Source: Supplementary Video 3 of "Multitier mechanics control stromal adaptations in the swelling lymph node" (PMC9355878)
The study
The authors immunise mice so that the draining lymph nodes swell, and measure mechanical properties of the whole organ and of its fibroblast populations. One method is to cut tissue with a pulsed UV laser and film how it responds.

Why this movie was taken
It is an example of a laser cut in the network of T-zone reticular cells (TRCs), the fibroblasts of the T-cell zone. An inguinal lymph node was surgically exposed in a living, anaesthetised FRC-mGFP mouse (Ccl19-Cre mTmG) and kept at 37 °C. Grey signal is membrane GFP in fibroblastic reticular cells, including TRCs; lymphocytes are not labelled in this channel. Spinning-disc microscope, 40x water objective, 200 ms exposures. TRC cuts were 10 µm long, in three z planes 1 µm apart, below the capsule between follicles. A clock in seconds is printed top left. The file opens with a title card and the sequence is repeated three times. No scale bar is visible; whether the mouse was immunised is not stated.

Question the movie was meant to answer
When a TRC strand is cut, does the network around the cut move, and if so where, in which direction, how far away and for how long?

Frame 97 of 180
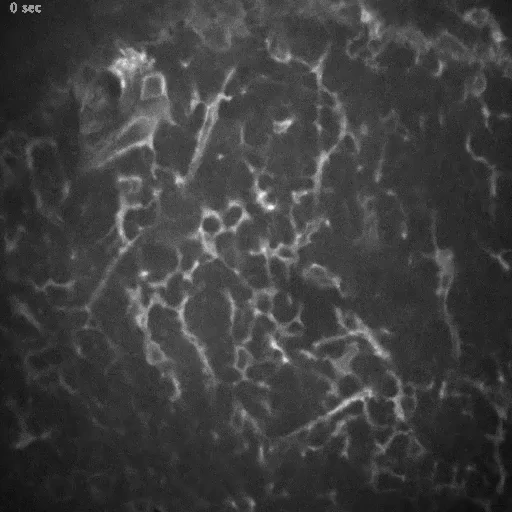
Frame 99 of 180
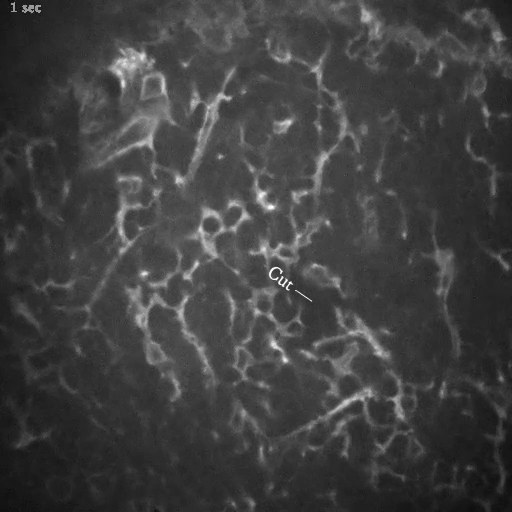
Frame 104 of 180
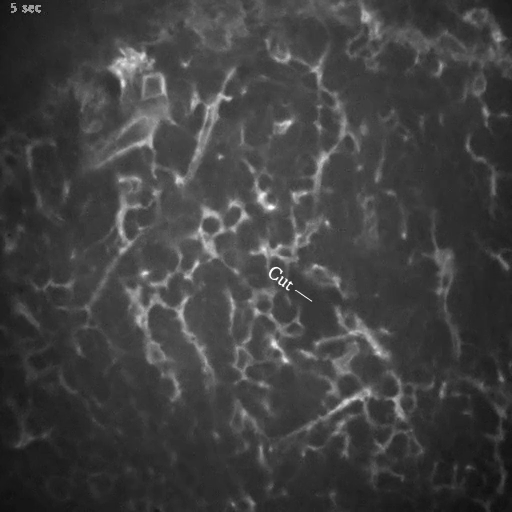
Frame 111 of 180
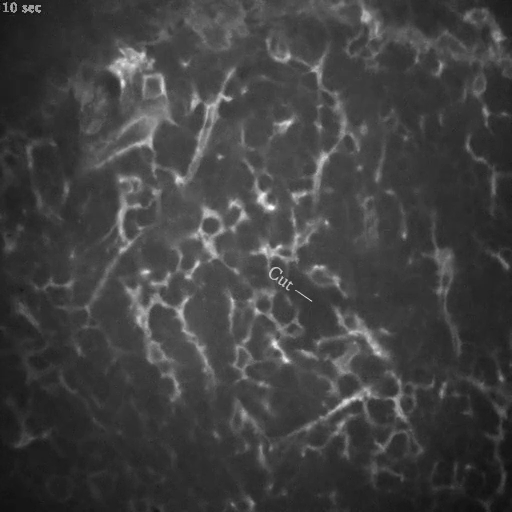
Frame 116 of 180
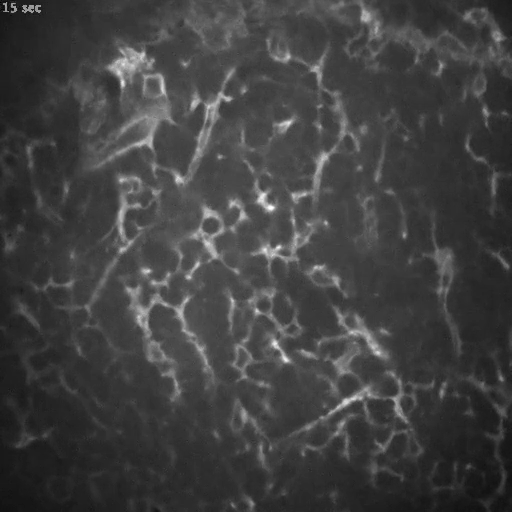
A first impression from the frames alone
Outlines sharpen on one side of the cut while openings close on the other, as if the mesh tilts or recoils in depth. Seen: the elongated cell changes from a diffusely filled shape to a rim around a dark centre, and the ring beside the oval loop becomes clearer. Meanwhile the branched cell's internal loop and the second paired loop close. Established: membrane GFP looks filled when a section grazes a cell's surface and rim-like when it passes through the middle. Inference: these cells may be moving through the section by different amounts. The notes treat depth change as a nuisance, but it could be part of the response, because a strand in a three-dimensional mesh can release load mostly along depth. Breathing, slow stage drift or tissue tilt are the plain alternatives.

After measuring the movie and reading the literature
Outlines change after laser cut, focus drift likely
In one film of a laser-cut mouse lymph node, some cell outlines open and others close over 21 seconds, but 113 openings do not reliably sort by side of the cut, and slow drift of tissue through the focal plane is the simplest explanation, though it could not be tested directly.

Whether the mesh relaxed in depth cannot be settled from this film: it has one optical plane, one cut, no frame before the cut and no no-pulse control. What can be checked is the pattern.

Fibroblasts of the T-cell zone form a three-dimensional mesh, and the film shows one slice for about 21 s. All four outline changes named by the first reader are real: an elongated cell becomes rim-like, one ring clears, the branched cell's loop fills and the second paired loop closes. Playbacks agree, so compression is not the cause.

The sided pattern is not confirmed. Three of the four objects lie on the same side of the cut line, one opening and two closing. My first count favoured a side rule (8 opened and 3 closed against 0 and 4, Fisher p about 0.026 by hand), but it had excluded three of those objects. With them restored, 113 openings in all, the count within 110 px is 8/4 against 1/4, p=0.13; 16% of random lines split the field as strongly. No tilted plane fits the field.

Space and time are ambiguous. Change is greater near the cut and lateral displacement is weakly centred there, but the part that in-plane matching cannot remove is centred over 100 px away, with the caveat that the label hid tiles by the cut. Growth is nearly steady, about 0.4 µm in all, some ten times slower than mean recoil in the paper. Steadiness alone does not exclude relaxation: the paper's kymographs are also drawn with straight slopes.

Video 2 supplies a comparison. Focusing through another node without a cut also opens and closes neighbouring loops and turns filled cells into rims, so mixed changes need no cut. It is imperfect: loops there mostly close, and neighbours agree less than in the main movie. Video 4 is inconclusive.

I judge slow drift through focus most likely (55%), in-plane repositioning next (25%), cut-driven depth relaxation possible (15%). The first is inferred, not measured. The source paper plots the same field as in-plane vectors and, in the passages and figures read, does not discuss depth; its companion paper also treats recoil laterally in the passages read. What is left is a caution about reading single-plane films. Z-stacks before and after cutting, with a no-pulse control, would decide.

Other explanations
1) In-plane repositioning and deformation of loops after the cut, as the authors state; about 25%. For: displacement is largest near the cut and loops change shape. Against: about 1.1 µm/min, some ten times below mean recoil of roughly 10-19 µm/min (Fig. 4c; individual cuts spread lower); radial motion at 60-140 px is slightly toward the cut (-0.34, -0.21 px), within 60 px +0.06; affine matching leaves the mismatch.
2) Cut-driven relaxation or tilt in depth (first reader); about 15%. For: larger change near the cut, persistent but non-significant 8/4 against 1/4, p about 0.026 in the first count. Against: three of the four named objects share one side with opposite signs; no significant side rule or tilt plane; mismatch not centred on the cut. Not testable without z.
3) Breathing; about 3%: no oscillation.
4) Compression; under 2%: playbacks agree.

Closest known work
Nearest: PMC9355878 (source; opened, passages and figures), same field and interval, plotted as in-plane vectors. PMC9355877 (companion; opened, passages): laser ablation in the same kind of network, mean recoil 0.42 µm/s, network "recoiled in all directions adjacent to the ablation site"; lateral only in the passages read. PMC10366990 (opened, passages): Drosophila recoil protocol with z-stacks before and after the cut, for morphology. PMC7187339 (opened, passages): axial motion can misrepresent displacement in intravital imaging; same artefact class, no cuts. PMC7318612 (not opened): z-motion correction in brain. Left as new: only the description of mixed, patchy opening and closing in this one movie; its cause is untested.

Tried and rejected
Global registration: at most about 0.15 px shift left. Dense flow and warp residual: dominated by the printed "Cut" label, replaced by masked affine tiles. Sharpness map near the cut: label-contaminated, masked for the fit. First side test excluded three of the named objects; replaced by a check. Video 2 depth calibration: z step unstated, frames duplicated or cross-faded, so qualitative. Video 4 change per second: only the first pre-cut block is clean (0.028 low, 0.038 high tension); late values 0.018-0.036 and 0.021-0.030, so the low-tension panel at times exceeds its pre-cut value; I withdraw my earlier statement that it never did. In the high-tension panel the upper strip moves up to 1.18 px and partly back (0.26, 0.6, 1.18, 0.6), so slow movement after a cut occurs there too, cause unknown. A syntax failure was rerun. Literature searches on depth recoil found nothing closer.

